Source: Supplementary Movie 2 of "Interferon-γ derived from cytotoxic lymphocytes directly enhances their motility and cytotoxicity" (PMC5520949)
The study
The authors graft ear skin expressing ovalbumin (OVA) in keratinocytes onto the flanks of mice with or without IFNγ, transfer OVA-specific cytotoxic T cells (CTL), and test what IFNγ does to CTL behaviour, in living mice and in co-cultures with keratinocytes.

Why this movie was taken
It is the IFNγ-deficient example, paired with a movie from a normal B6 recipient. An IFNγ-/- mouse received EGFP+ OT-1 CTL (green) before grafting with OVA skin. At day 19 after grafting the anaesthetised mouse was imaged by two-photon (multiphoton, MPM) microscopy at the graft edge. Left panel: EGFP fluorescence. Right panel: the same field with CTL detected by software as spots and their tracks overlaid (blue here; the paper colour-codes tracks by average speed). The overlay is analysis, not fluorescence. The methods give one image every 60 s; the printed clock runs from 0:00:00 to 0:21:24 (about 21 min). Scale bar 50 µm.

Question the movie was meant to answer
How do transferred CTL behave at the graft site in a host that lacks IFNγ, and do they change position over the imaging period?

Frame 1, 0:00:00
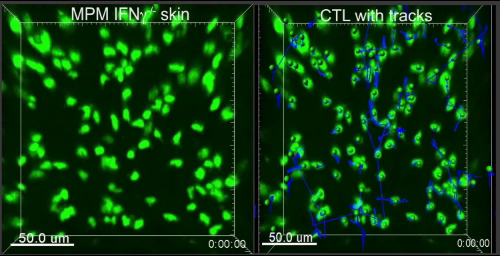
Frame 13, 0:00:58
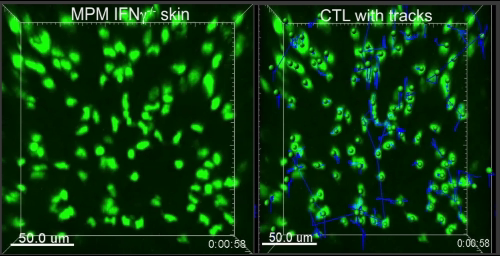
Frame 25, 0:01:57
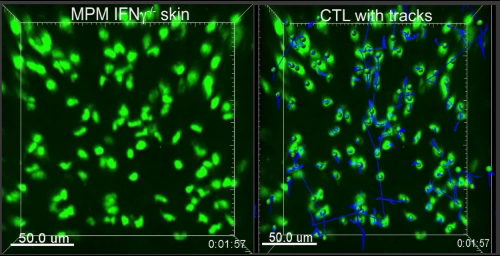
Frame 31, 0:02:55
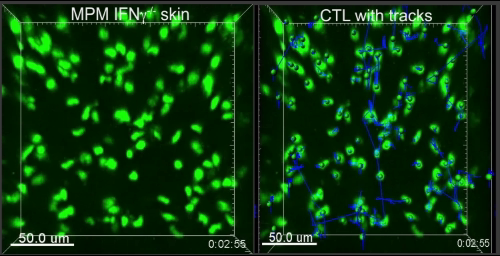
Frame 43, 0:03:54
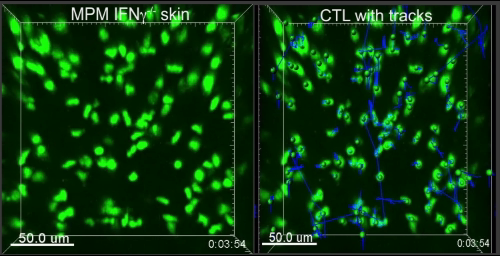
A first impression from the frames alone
Three back-and-forth CTL appear to share a slow cycle of roughly 7-10 minutes. Seen: the CTL right of the cluster is far from its held partner near 0:00:00, 0:08:45 and about 0:17:31-0:18:29, and close to it near 0:03:54-0:05:50, 0:12:39-0:13:37 and 0:21:24. The upper CTL is against its group near 0:00:58, 0:06:49-0:08:45 and 0:15:34, and away near 0:03:54, 0:10:42-0:11:41 and 0:19:28. The dumbbell CTL passes its body in one direction at about 0:02:55 and 0:12:39, and in the other at 0:06:49 and 0:16:32. The cycle lengths are similar but the phases differ, and nearby CTL stay still, so one shared tissue oscillation is a poor explanation. Inference: each CTL may alternate its front and rear with a characteristic internal time, for example through actin-myosin polarity reversal, while confined to a short path. Only about two cycles per cell are seen, and these cells were picked because they move, so coincidence is a real alternative.

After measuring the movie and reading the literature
A few graft T cells shuttle every nine minutes
In one film of a skin graft on a mouse lacking interferon-gamma, 4 of 30 moving killer T cells went back and forth over the same short path about every nine minutes, but with only two to two and a half cycles filmed, chance or simple turning at path ends can explain the shared timing.

What is missing comes first. The claim of a common internal cycle needs many cycles per cell, and this file has 23 true time points 58 s apart, at most two and a half cycles. It also needs a null that does not choose the period in advance. I ran that test and it is undecided: four regular traces within one frame of each other give p from 0.005 to 0.07 as assumed step persistence rises from 0.5 to 0.9, and within three frames, p from 0.02 to 0.34. Perturbation and labelled tissue do not exist.

What is seen is simpler. Two of the three named CTL shuttle. The upper CTL leaves and rejoins its group, turning near t1, t4, t8-9, t12, t16-18 and t21, over 13.7 um; the dumbbell CTL fills its left lobe, its right, its left, its right and its left again. The third fails: it is two overlapping objects, one nearly still and one brightening at uneven gaps.

In the whole inner field, 30 traces moved enough to test. Four have a regular cycle of 8.75-9.75 frames: the two above, a CTL running 17.8 um, and one stretching over 7.0 um. These are real cell movements, since still CTL beside them do not share them and phases of five shuttlers are scattered. But five further regular traces have cycles of 13-20 frames, and the pixel autocorrelation has no peak at nine frames. Without the reader's own choices, two remain in the window against 0.26-1.1 expected (p 0.03-0.32).

The hint worth keeping is that the four periods match although measured ranges run from 7 to 17.8 um; longer paths had higher peak speeds. A timer could do this, and so could four coincidences. My preferred reading, inferred, is CTL held in short paths that turn at the ends. Cells on short lanes and in two-basin patterns do this, with period set by lane length and reversal time, and T cells in matrix reverse direction.

In the B6 movie 0 of 20 movers shuttled at 7-11 min. Planted shuttles were recovered there in 13 to 22 of 40 trials, and in 12 of 40 in the main movie, so the method sees such cells but misses many. With one movie per host, no IFNg effect can be claimed.

The paper gives displacement, length and speed. Figure 2d draws the retraced tracks of this same field without timing.

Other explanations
1. INTRINSIC POLARITY TIMER of about 9 min (first reader): 10%. For: 4 of 30 traces at 7.5-10.5 frames against 0.3-1.2 expected (p 0.0007-0.03, persistence 0.5-0.9), periods equal over 7-17.8 um. Against: that window was taken from the claim. Scanning all windows instead gives, for 4 traces in 1 frame, p 0.005, 0.013, 0.045, 0.07, and in 3 frames, p 0.02, 0.09, 0.19, 0.34, at persistence 0.5, 0.7, 0.8, 0.9. Leaving out the reader's cells, 2 remain against 0.26-1.1, p 0.03-0.32. 5 of 9 regular traces have 13-20 frame periods.
2. COINCIDENCE AND SELECTION among unrelated random reversals: 22%. For: 2-2.5 cycles, the window-free result, broad half-cycle lengths peaking at 3-5 frames. Against: two regular cells lie outside the reader's choice; 1-frame clustering is below 0.05 for persistence up to 0.8.
3. SHARED TISSUE, BREATHING OR FOCUS OSCILLATION: 5%. Against: still cells lack it; axial phases of five shuttlers are scattered (R 0.23, p 0.79; five phases have little power). For: some pairs correlate (0.70; -0.69), and sharpness fits 7.25 frames.
4. DIFFERENT CELLS SWAPPING PLACES between 58-s frames: 3% for the four clean traces, which can be followed through every frame; likely for the CTL right of the cluster.

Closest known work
NEAREST, PMC11062138 (opened): review; cells turn at the ends of short lanes, giving quasi-periodic motion whose period is set by lane length and reversal time. Same: back-and-forth in a short path. Differs: mesenchymal cells on patterned lanes. Left as new here: the same behaviour in a few CTL in living skin, one movie.
PMC12392504 (opened): MDA-MB-231 cells hop in a limit cycle between two basins joined by a narrow bridge; resembles the dumbbell CTL, but cultured cancer cells and a simulation.
PMC2276041 (opened): T cells in 3D matrix show 'rapid directional oscillations'; no period in the passages returned.
PMC7393769 (opened): Th1 cells in inflamed dermis, confinement and arrest measured; no timed reversals in the passages returned.
PMC5415560 (opened): CTL in skin grafts; searched motility words returned no passage.
PMC6510777 (opened): T cells in packed microchannels; no passage on reversal.
PMC13743076 (not opened): abstract on oscillatory migration of confined keratinocytes.
PMC11145245 (not available): known only as a title cited in PMC12392504.

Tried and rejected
Pixelwise sinusoid fits against AR(1) noise: many pixels above R2 0.6 at 6-10 frames, but the null was too rough (lag-1 0.52 in data, 0.41 in null) and the mean autocorrelation has no peak at lag 9, which counts against a field-wide period. Step-shuffled walk: p<0.001 for four traces, but it broke up smooth runs (2.7 regular traces at any period against 9 observed), so it overstated the case; replaced by persistent walks. The persistence value itself is not fixed by the data: step autocorrelation of the four traces is 0.36-0.57, in single 23-point traces. Seven automatic tracks with jumps or swaps were excluded by eye before the fits. Global phase locking, suspected from kymographs, was not supported. Breathing aliasing, focus cycling and repeated frames were rejected as causes. Correction to my first version: the dumbbell range is an index, not micrometres.

